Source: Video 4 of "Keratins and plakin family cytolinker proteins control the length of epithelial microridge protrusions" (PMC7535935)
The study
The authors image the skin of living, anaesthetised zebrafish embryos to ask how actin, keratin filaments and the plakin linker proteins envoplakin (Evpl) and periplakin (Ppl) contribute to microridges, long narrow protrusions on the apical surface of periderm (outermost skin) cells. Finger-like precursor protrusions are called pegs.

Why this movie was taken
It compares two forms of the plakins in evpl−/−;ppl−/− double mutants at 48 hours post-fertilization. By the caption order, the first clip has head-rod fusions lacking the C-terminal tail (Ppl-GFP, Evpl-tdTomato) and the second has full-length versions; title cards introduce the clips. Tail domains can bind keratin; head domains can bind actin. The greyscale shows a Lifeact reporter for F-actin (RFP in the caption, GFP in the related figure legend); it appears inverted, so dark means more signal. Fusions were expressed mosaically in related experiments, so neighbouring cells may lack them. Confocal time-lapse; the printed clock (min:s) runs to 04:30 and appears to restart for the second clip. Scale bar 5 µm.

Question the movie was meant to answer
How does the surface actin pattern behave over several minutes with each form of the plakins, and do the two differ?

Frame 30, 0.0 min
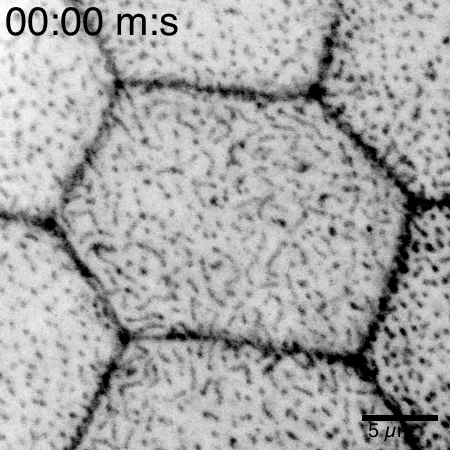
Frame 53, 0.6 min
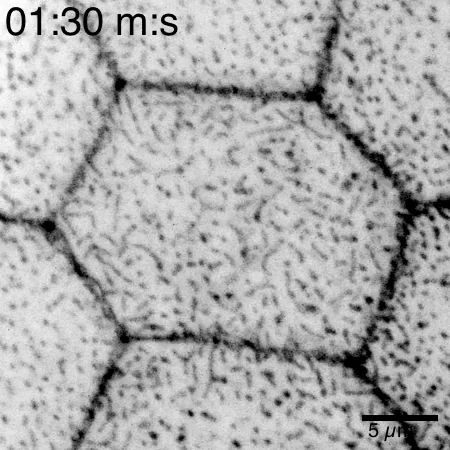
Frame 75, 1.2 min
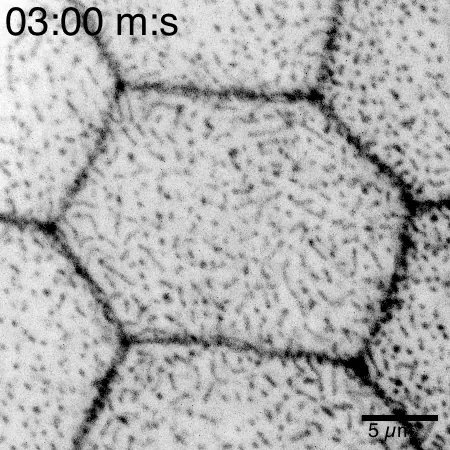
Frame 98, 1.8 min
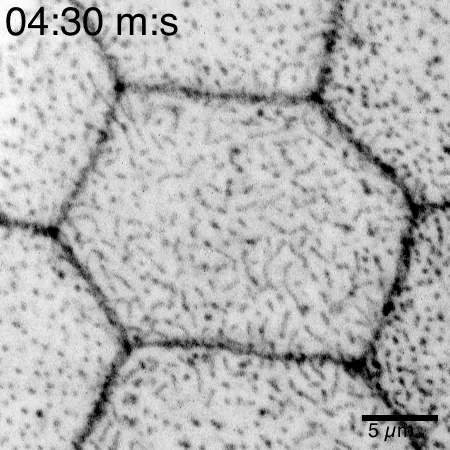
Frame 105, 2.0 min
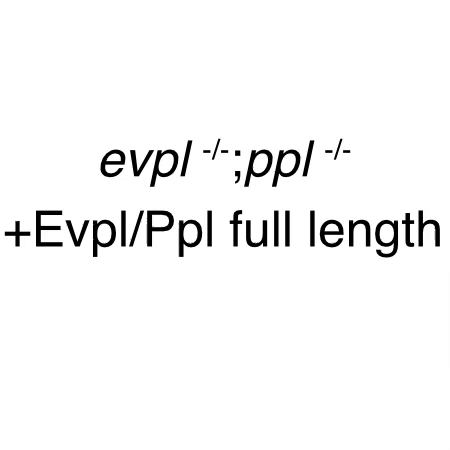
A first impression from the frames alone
Elongation and persistence may be separable: short structures are also steadier with full-length plakins. Measured in the notes: 1-3 µm structures hold their places better in the full-length cell (about 77% over 90 s) than in the head-rod cell (about 60%), so ridge length alone does not explain the difference. The head-rod cell still carries rods up to a few micrometres long, and a few ridges last the whole clip, while its pegs turn over at a rate similar to the neighbours' pegs. Inference: heads and rods may permit modest elongation without fixing position, and the tail, probably through keratin, may anchor even short structures before they become long. Crowding by long neighbouring ridges could instead hold short ones in place.

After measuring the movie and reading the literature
Short skin ridges hold still with full-length plakins
In the one fish-skin cell filmed for each condition, actin ridges of the same short length (1-3 µm) kept their places better with full-length plakin linker proteins than with tail-less ones, a gap that crowding alone does not explain, although it vanished right beside long ridges.

The tests that would settle cause cannot be run here: there is one head-rod and one full-length cell, with no fusion level and no keratin channel. What follows describes those cells.

Microridges are built from pegs that fuse and lengthen. The paper argues that plakin tails bind keratin, stabilising ridges so that they elongate. The first reader asked whether steadiness merely follows length. In these cells it does not. Structures of 1-3 µm kept 0.62 of their skeleton in place over 90 s with head-rod fusions and 0.79 with full-length ones, after removing chance overlap. The direction held in 9 of 9 segmentation settings, though narrowly at the loosest, and 7 of 7 start frames. It held when each object could shift to its best local match, so the head-rod clip's drift is not the cause, and for isolated structures never seen as part of a longer ridge.

Crowding is not the whole answer, but may be part. The full-length cell leads in 4 of 4 density bins, and in Video 3 a wild-type 24 hpf cell sparser than the head-rod cell scores 0.83. Yet within 0.5 µm of a long ridge the gap vanishes (0.76 against 0.79), and in the densest bin it is 0.05.

Other results limit the claim. Pegs below 1 µm reverse (0.62 head-rod, 0.36 full-length, poorly detected). Whether length steadies head-rod rods depends on the score: flat by the continuous one, rising by counts. Three neighbours of the head-rod cell score 0.53-0.70, so the head-rod cell is no steadier than cells whose expression is unknown, and one neighbour's interval overlaps full-length.

Keratin is inference. Fig 1E shows it in many mid-sized protrusions at 48 hpf. But the paper says it is not abundant in 24 hpf ridges, while 1-3 µm ridges in 2 of 2 wild-type 24 hpf cells were as steady as full-length ones. The paper likens head-rod cells to young wild-type cells, yet by eye its plots put 24 hpf nearer full-length; the central 24 hpf movie cell is somewhat steadier than that plotted average. Trace keratin, another role of the tail, or low fusion dose remain possible.

The whole-cell effect is published (Fig 8D, 11 cells each). The length-matched version was not found in the source or in the papers searched, but two related microridge papers could not be read. It is a refinement of a known result, needing many cells with fusion and keratin imaged and ridges scored by length and spacing.

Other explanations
1. CROWDING by long ridges. For: the gap vanishes within 0.5 µm of a long ridge; HR persistence rises with density from 0.52 to 0.70; the densest-bin gap is 0.05. Against: FL leads in 4 of 4 density bins and at 0.5-0.8 µm (0.80 vs 0.65) and 0.8-1.5 µm (0.74 vs 0.62); sparse wild-type 24 hpf scores 0.82 in its lowest density bin. Sole cause about 0.12; contributor about 0.5.

2. PLAKIN DOSE or a weakly expressing HR cell. For: fusion is not shown in the clip, Fig 6B ties length to dose, HR looks like its neighbours. Against: Fig 8D shows the same whole-cell direction in 11 cells per category. About 0.3 for the length-matched part.

3. DRIFT OR FOCUS. For: the HR clip drifts (shifts to 3.8 px), FL does not. Against: local best-shift keeps the gap; focus was not measured directly. About 0.08.

4. FRAGMENTS of long ridges. 47% of FL objects adjoin a ridge of 3 µm or more in an adjacent frame; dropping them leaves 0.78 vs 0.59. About 0.07.

5. NOISE OR THRESHOLD. Ridge SNR about 10 in both; FL stays at 0.67 with SNR 7.7. Small gap at the loosest threshold. About 0.07.

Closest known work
Nearest: PMC7535935 (the source, opened). Same movies, same direction at whole-cell level in 11 cells each. What is left as new: the comparison at matched length and density, the reversal or failure for pegs, and wild-type 24 hpf 1-3 µm ridges matching FL; each in 1-2 cells.
PMC10238495 (opened, keyword passages): microridge segmentation, bending and actin-cluster dynamics; no plakin comparison or persistence by length in the passages read.
PMC4309568 (opened, keyword passages): wild-type ridges bend, break and reconnect, actin treadmills; no plakin comparison seen.
PMC6704121, PMC4895443: abstract openings only.
van Loon 2020 and 2021: seen only as citations, not found by search, not read; a length-dependent stability result there cannot be excluded.

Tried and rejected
- Combined run including dense optical-flow registration returned nothing; replaced by translation registration and local shift search.
- Early ridge function failed on a library argument; rewritten.
- Neighbours in the full-length clip: dim, high chance overlap (0.4-0.7), not usable.
- Counts of objects with at least half retained: chance 0.2-0.5 and favour long objects, so the continuous score was preferred; both are reported.
- 'Length brings no steadiness in head-rod cells' as a firm claim: dropped, since the two scores disagree.
- 'Even short structures' for anything under 1 µm: not supported.
- Crowding as sole cause, drift, fragments and noise: tested, do not remove the overall gap.

